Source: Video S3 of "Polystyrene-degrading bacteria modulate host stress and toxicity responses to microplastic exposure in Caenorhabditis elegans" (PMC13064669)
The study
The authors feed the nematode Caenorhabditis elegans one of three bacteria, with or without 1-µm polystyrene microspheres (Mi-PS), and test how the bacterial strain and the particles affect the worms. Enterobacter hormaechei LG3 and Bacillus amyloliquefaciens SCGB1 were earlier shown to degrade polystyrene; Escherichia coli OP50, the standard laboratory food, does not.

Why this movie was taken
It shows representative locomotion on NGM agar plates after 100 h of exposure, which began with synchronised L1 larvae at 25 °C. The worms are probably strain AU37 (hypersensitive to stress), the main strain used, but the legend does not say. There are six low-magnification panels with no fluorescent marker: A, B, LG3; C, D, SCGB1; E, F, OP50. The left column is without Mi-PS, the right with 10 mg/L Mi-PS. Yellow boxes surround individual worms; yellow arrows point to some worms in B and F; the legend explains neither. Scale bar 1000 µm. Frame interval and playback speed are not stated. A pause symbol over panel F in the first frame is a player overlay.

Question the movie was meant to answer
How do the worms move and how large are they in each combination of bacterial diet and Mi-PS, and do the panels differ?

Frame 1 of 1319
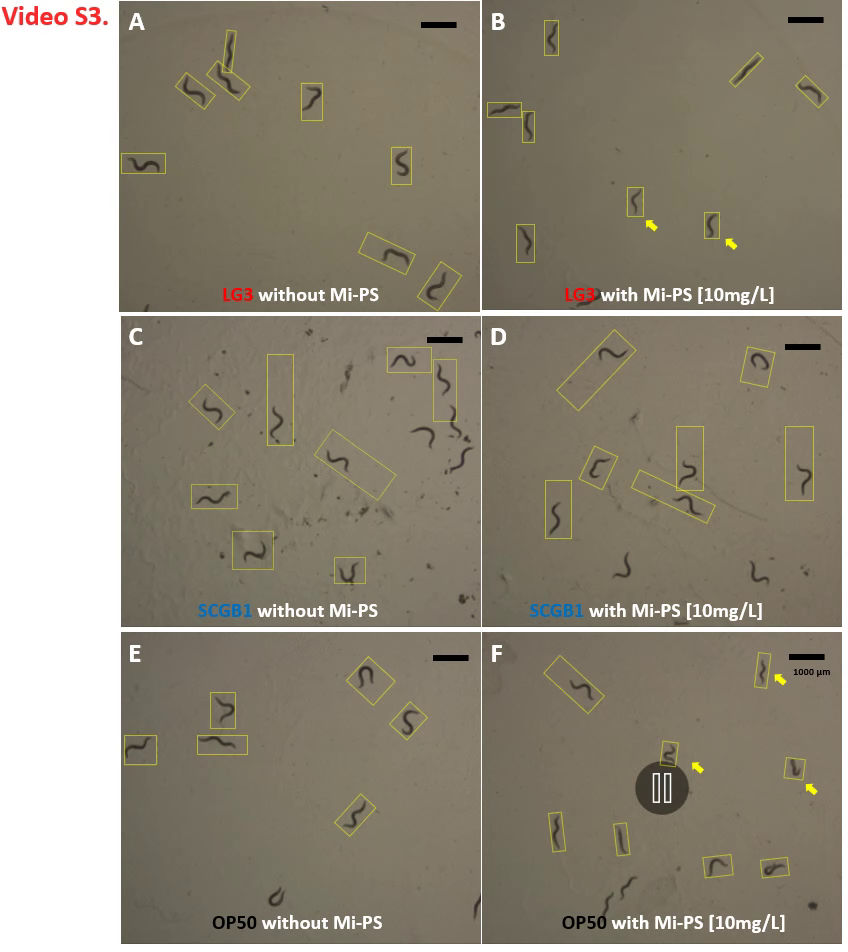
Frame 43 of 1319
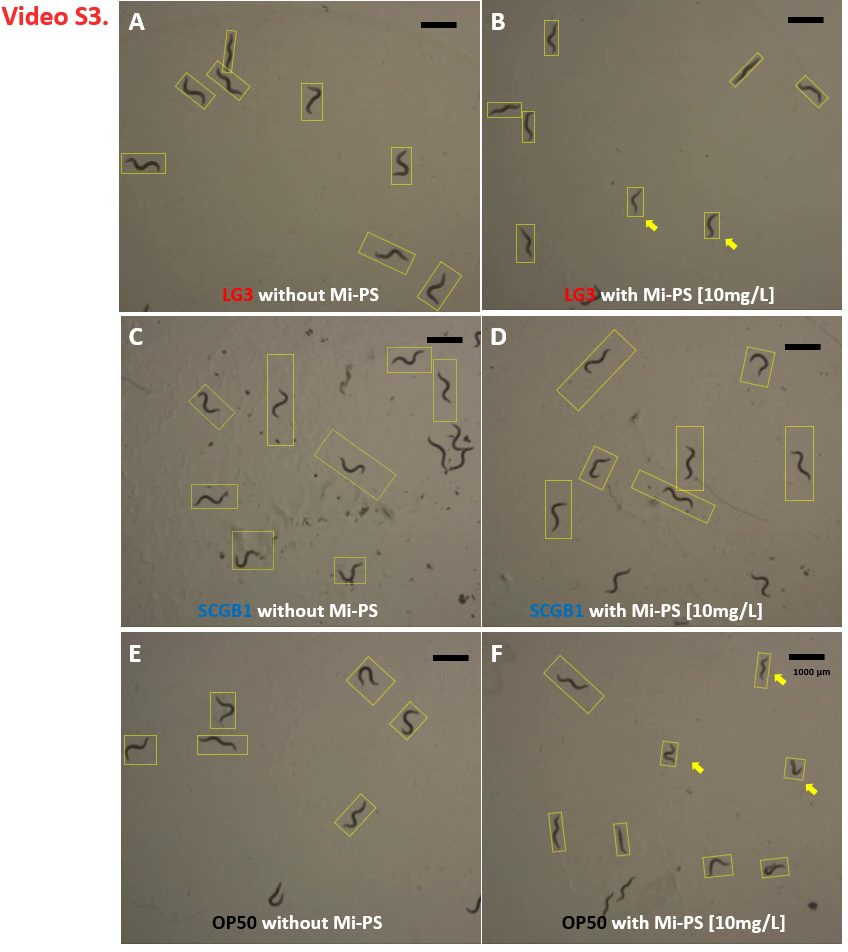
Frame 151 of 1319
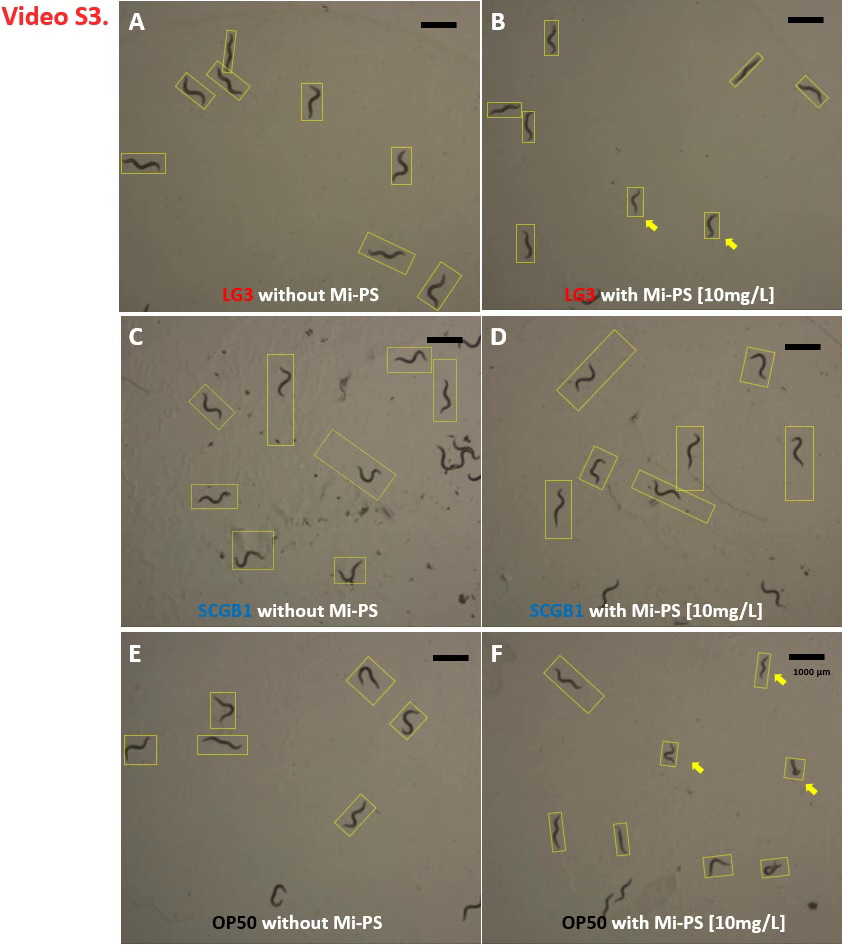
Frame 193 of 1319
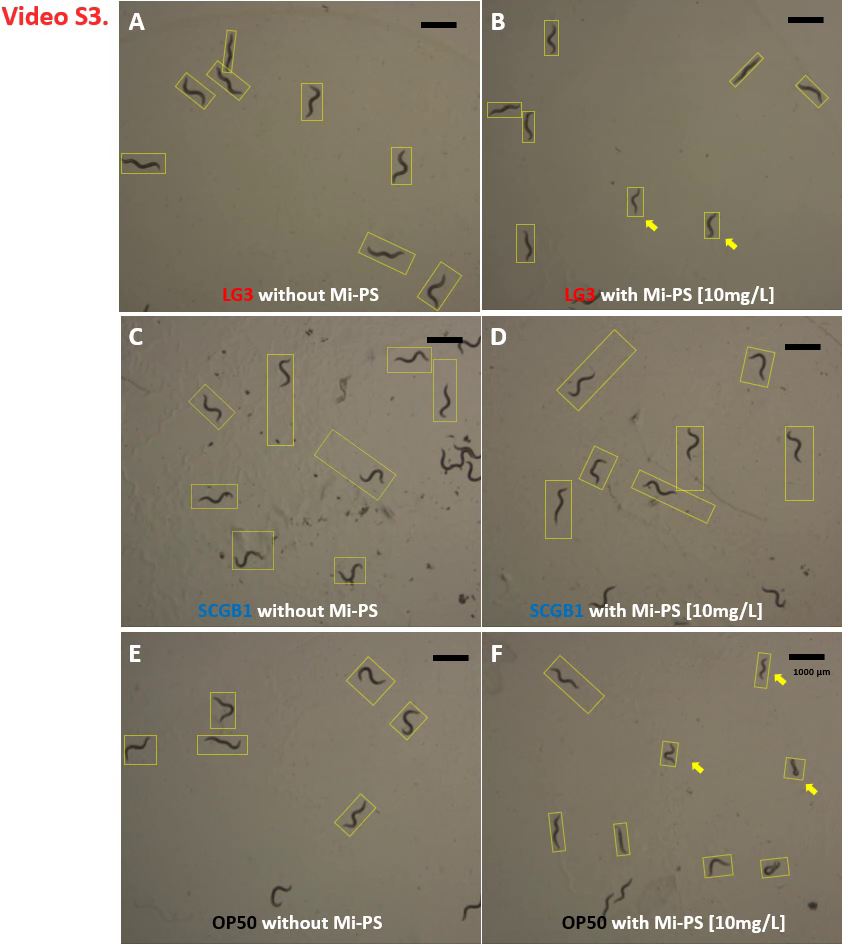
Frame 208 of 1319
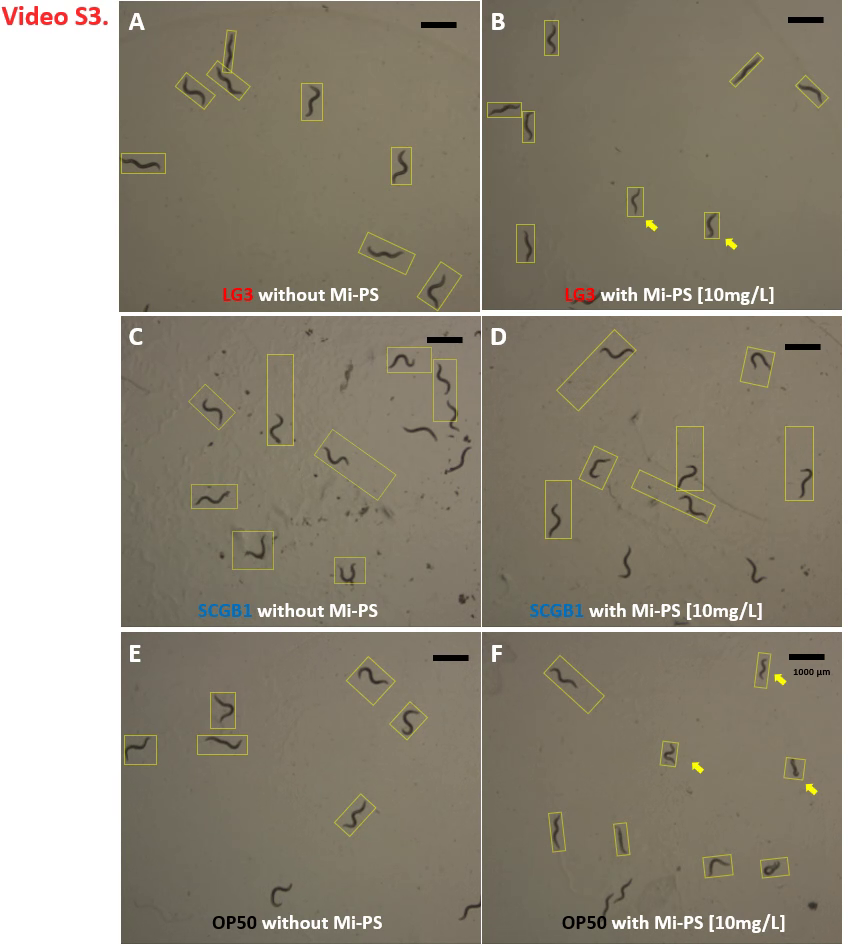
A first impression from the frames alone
Mi-PS goes with smaller worms on LG3 and OP50 but not on SCGB1, although LG3 also degrades polystyrene. Seen: without Mi-PS, worms are about 1.2 mm long on all three diets. With Mi-PS, LG3 and OP50 worms average about 0.9-0.95 mm, are thinner, and include small animals without arrows; SCGB1 worms stay about 1.2 mm. Background: both LG3 and SCGB1 degrade polystyrene and OP50 does not. Inference: if degradation protected growth, LG3 should behave like SCGB1, yet it groups with OP50. Protection may therefore come from something else in SCGB1, such as bead binding in a matrix, less bead ingestion, gut barrier effects, or nutrition that offsets dilution of food by beads. Few worms, possibly selected, and the scale bars are assumed correct.

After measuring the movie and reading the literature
Plastic beads stunt worms on two of three diets
In one filmed field per condition, worms raised with tiny polystyrene beads were shorter on two of three bacterial diets but not on the third, and because one of those two bacteria also degrades polystyrene, degrading ability alone does not predict protection, a result the source paper already plots and discusses.

What cannot be shown comes first. The movie has one field per condition, and neither other movie shows body length by diet, so there is no replicate here and no test of cause. Growth on heat-killed bacteria or with silica beads would be needed; I found neither in what I opened.

Within these fields the size pattern is real. With beads, 7 of 8 LG3 worms and 7 of 9 OP50 worms are shorter than every one of 23 bead-free worms; 0 of 9 SCGB1 worms are. Mean length falls to 0.78 of control on LG3, 0.69 on OP50 (0.73 without two coiled worms) and stays at 0.99 on SCGB1. Scale bars match, and the pattern survives three thresholds and removal of arrowed worms.

Some measurements go the other way. Two of 9 SCGB1 bead worms are shorter than the shortest SCGB1 control; SCGB1 worms are slightly thinner (p=0.02); OP50 thinning is not secure (p=0.07). The movie exaggerates the loss relative to the paper's means (0.87 on OP50, 0.83 on LG3), as chosen fields might. Whether OP50 worms are stunted more than LG3 worms is unresolved.

The reader's inference that degradation alone does not predict protection stands for these three strains. Two offered alternatives do poorly: SCGB1 binds the fewest beads on the worm medium, and bacteria outweigh beads about 3000 to 1, with SCGB1 worms maturing later, not sooner. Lower bead retention with continued feeding fits best, but small worms might retain beads because they are small. Gut-barrier damage, proposed by the authors for LG3, remains open.

The finding is not new. Fig. 6D-F plots it, the text cites this movie for the small slow worms, and the Discussion explains why two degraders differ. Bead stunting on OP50 was also reported elsewhere (PMC11944320).

One caution for readers: the 100 h OP50 and LG3 length dots in Fig. 6 look identical at both doses, and the LG3 control bar (about 1033) disagrees with its label (1085.9); the control pumping dots look shared too. This is an eye judgement at low resolution, most simply a plotting slip. The movie's LG3 recordings are separate and do show shortening, in 7 of 8 worms.

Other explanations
(1) Polystyrene degradation alone protects growth: about 3%. Against: LG3 degrades, yet 7/8 worms are below every control. The authors instead argue LG3's oxidation of beads and styrene-related products may harm; that is still a degradation effect, of the opposite sign, and cannot explain OP50. (2) SCGB1 protects by trapping beads: about 5%. Against: attachment 45.8% SCGB1, 93.7% LG3, 78.7% OP50, matrix seen in LG3. Caveat: under carbon limitation SCGB1 attachment rises to LG3's level, but worms were on NGM. (3) Food dilution offset by richer SCGB1 food: about 4%. Against: bacteria 30 g/L to beads 10 mg/L, about 3000:1; SCGB1 worms without beads are shorter at 50 h and start laying about 56-58 h instead of 42-50 h (panel labels, Fig. S7). (4) Gut-barrier damage on LG3/OP50: about 13%; the authors propose it for LG3 citing Video S1B; not tested for growth in what I opened. (5) Diet-dependent developmental timing: about 10%. SCGB1 worms mature later, so exposure covers different life stages; it cannot alone explain with/without differences inside a diet. (6) Field or animal selection creates the pattern: about 5% for its existence, perhaps 50% for its exaggerated size, since movie losses exceed the paper's. Arrested or delayed development is a description that could overlap with any of these; the movie cannot stage worms.

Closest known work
Nearest: PMC13064669 (source; opened): same assay and result, already explained by strain-specific retention, metabolites, LPS and DAF signalling; nothing is left as new in the finding. Nearest other: PMC11944320 (opened): polystyrene 0.6-1 µm on OP50 from L1 for 72 h cut body length 12.8%, 8.7% and 12.7%; Weizmannia coagulans alleviated reproductive toxicity. Same: stunting on OP50 and a protective bacterium. Differs: no comparison of two degraders, rescue measured on reproduction. Seen as abstract openings only: PMC11757873 (probiotics adsorb and help excrete beads), PMC10363603 (review), PMC13203649 (Artemia gut microbiota).

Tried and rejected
Frames as replicates: rejected, clip loops. First segmentation failed; a full tracking run returned nothing; automatic linking split fast SCGB1 worms into duplicate tracks; replaced by hand-listed worms at three thresholds. Coiled worms do bias F downward (0.69 becomes 0.73) but do not make the effect. 'OP50 is stunted more than LG3': not supported, CI includes 1. Unequal bars: rejected. Motion: swept/mean dark area C 2.1, D 2.8, others 1.2-1.5; SCGB1 worms move more with or without beads, so size loss is not a by-product of movement. Claims in my earlier draft that lengths run 8-20% above the paper's, and that OP50 stunting is at least as strong as LG3's, are corrected here.

